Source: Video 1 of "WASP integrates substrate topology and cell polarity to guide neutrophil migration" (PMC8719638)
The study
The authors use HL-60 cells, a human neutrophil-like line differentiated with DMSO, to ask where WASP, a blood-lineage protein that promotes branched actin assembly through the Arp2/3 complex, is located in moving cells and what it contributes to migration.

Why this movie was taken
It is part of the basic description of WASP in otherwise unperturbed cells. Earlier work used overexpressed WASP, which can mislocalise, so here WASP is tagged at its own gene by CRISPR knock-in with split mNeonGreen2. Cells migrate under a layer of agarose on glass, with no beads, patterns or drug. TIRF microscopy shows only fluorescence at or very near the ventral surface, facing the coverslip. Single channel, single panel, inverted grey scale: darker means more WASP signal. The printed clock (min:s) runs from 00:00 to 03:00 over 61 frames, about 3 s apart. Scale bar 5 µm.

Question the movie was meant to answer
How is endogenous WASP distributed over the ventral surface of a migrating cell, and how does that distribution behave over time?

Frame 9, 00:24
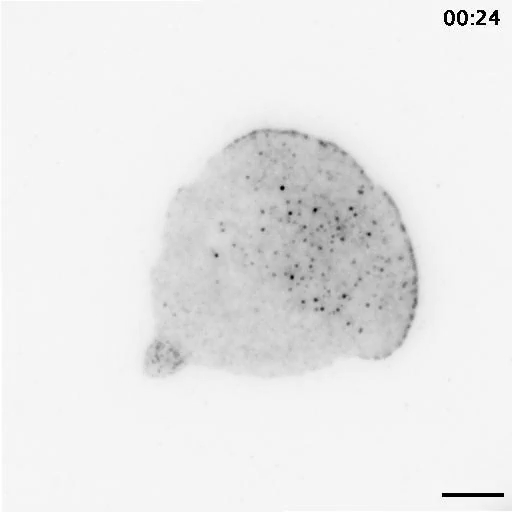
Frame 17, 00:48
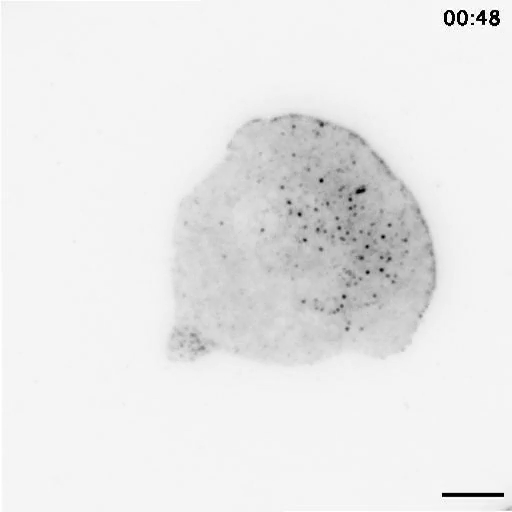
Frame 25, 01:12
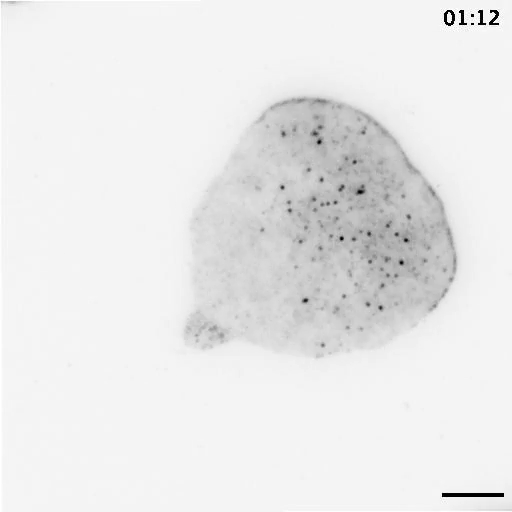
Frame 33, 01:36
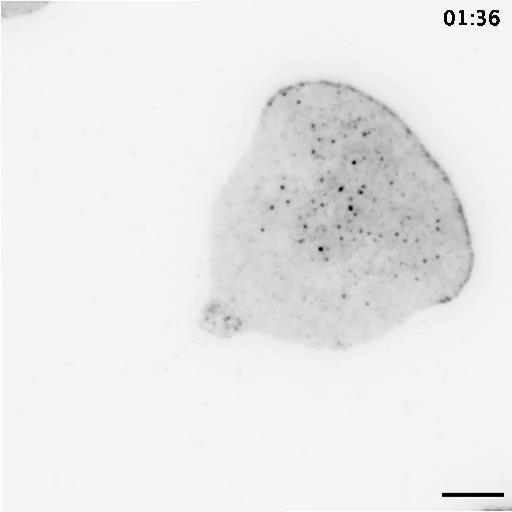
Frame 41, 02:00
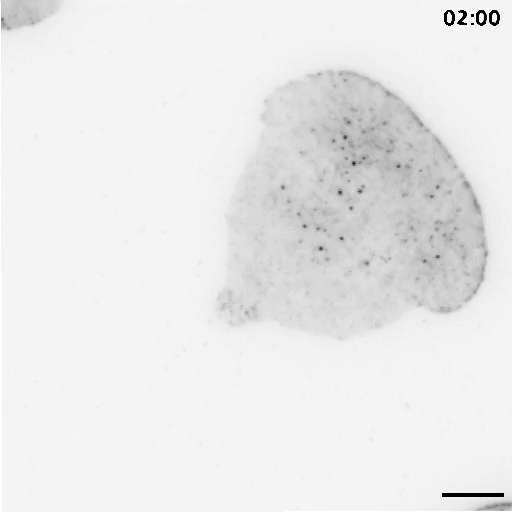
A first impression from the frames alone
A faint speck on bare glass coincides with a later long-lived WASP site. A very faint fixed speck sits ahead of the cell from about 00:15 to 01:00. The edge passes over it at about 01:12. From about 01:57, and most strongly at 02:24 and 02:39-02:54, a fluctuating WASP punctum occupies the same spot, within about 0.2 µm as read from the sheets. It is much stronger than the speck. This qualifies the summary's statement that sites ahead show no signal before coverage. A small particle or bump may indent the ventral membrane and recruit WASP, which would explain why sites are fixed and reused. Puncta are dense, so chance overlap is possible, as is plain fluorescent debris. The delay of roughly 45 s after coverage also weakens the link.

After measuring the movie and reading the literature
Glass speck beneath a later WASP spot
In one cell, a faint fixed speck on the glass lay about 0.13 µm from where a long-lived spot of the actin regulator WASP later formed, but this is 1 of only 3 clear specks the cell crossed, and nothing shows that the speck caused the spot.

The deciding tests, reflection or AFM of the glass and a count over many real specks, cannot be run on these files, and the repeat tests that could be run were negative. What follows is one event in one cell.

The observation holds. A faint, blur-limited speck stays fixed on bare glass from at least frame 6 until the cell edge arrives at about 01:12. About 40 s later a WASP punctum forms there and is present in 22 of 22 frames 40-61, with 6-9 times the speck's fitted amplitude. The centres differ by 0.13 µm, with little stage drift. At frames 31-36, under the cell, no bright site is visible there, so the late spot is not simply the speck seen through the cell.

Cause is untested. In favour, only 1.4% of newly covered ground lies within 2 px of a persistent site, and the strongest speck meets the strongest new site. The paper shows WASP gathering where beads, fibres or ridges indent the membrane in the front half.

Against, only 1 of 3 clear specks overrun became a persistent site. Over 13 fainter Video 1 candidates the excess (p = 0.022) rests on this one; candidates in Videos 2 and 3 (22 and 4) do no better than nearby positions. The same test on 10 beads of Video 4 is strongly positive. Many weak candidates may be codec noise, so this is a weak negative. In addition, 0 of 10 other persistent new-ground sites had a visible speck beforehand.

Timing is less telling than it first looks. This site began 42 s after coverage, 2.3 µm from the edge; the ten others began at 30-72 s, but were selected from a late window. An unselected search was swamped by edge signal, and its four unbroken long runs began at 21-48 s. Of 13 beads that gained WASP, 10 did so by 40 s and 3 at 80-150 s; 3 more never crossed threshold. All 13 were within 1 µm of the edge, but bead signal peaks farther back in Fig. 4. The offset also settles nothing, since bead offsets are 72-269 nm by a crude measure.

I therefore leave the cause open, with chance at 60-65%, indentation at about 27% and a chemical effect of residue at about 10%; these are judgements. The first reader's broader idea, that particles explain why sites are fixed and reused, is not supported. If real, this would be one accidental instance of the source paper's own principle, which the parts I read do not describe.

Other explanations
1) Chance overlap with a native punctum (60-65%). For: dense puncta (39% of new ground meets some punctum >25 DoG at some time, though <1% meets one for >=10 frames), ordinary timing, no repeat. Against: about 1-4% odds for so persistent a site. 2) Particle or bump indents the membrane and recruits WASP (about 27%). For: beads, collagen fibres and ridges do this. Against: 1 of 3 specks, no early response, no height data. The 132 nm offset argues neither way: bead-to-WASP offsets in Video 4 are 72-269 nm, median 143, 6 of 10 >=130, though these include overlay bleed and drift and so are upper-limit estimates. 3) Adhesive or chemical effect of deposited cell residue (about 10%). For: Video 2 shows tagged trails left on glass. Untested. 4) Debris seen through the cell: not supported, since the spot is not seen at frames 31-36 and is then 6-9 times the speck. 5) Hot pixel or stage drift: not supported, given blur-limited width, 1.6 px shift and drift <=0.5 px. 6) Compression: affects frames 1-5 and exact contrast, not presence in frames 6-22.

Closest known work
PMC8719638 (source, opened), the nearest: WASP gathers at substrate-induced inward deformations in the front half. Same: fixed substrate feature, WASP punctum on it. Differs: deliberate beads, fibres and ridges, many events, mostly faster; here one accidental speck of unknown height. Left as new: only the single speck-site coincidence on nominally flat glass. PMC12864879 (opened): nanobars recruit N-WASP through FBP17 and Cdc42; reconstituted, N-WASP. PMC7806483 (opened): neutrophils leave vesicle trails, a possible source of the speck; no WASP link in the passages read. PMC12889812 (opened, preprint): Cdc42- and WASP-dependent central actin network in confined neutrophils; no glass debris in the passages read. PMC8185649 (abstract only): WAVE complex at saddle curvature.

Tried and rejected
Stage drift, hot pixel and persisting debris fluorescence. Raw percentiles across Videos 2 and 3 looked mildly high but fell to chance against nearby, coverage-matched positions. Video 6: no testable specks. 'Any punctum ever' criterion: too loose, 39% by chance. Unselected birth times: dominated by edge signal. Offset as an argument against a particle: dropped, beads show similar offsets.

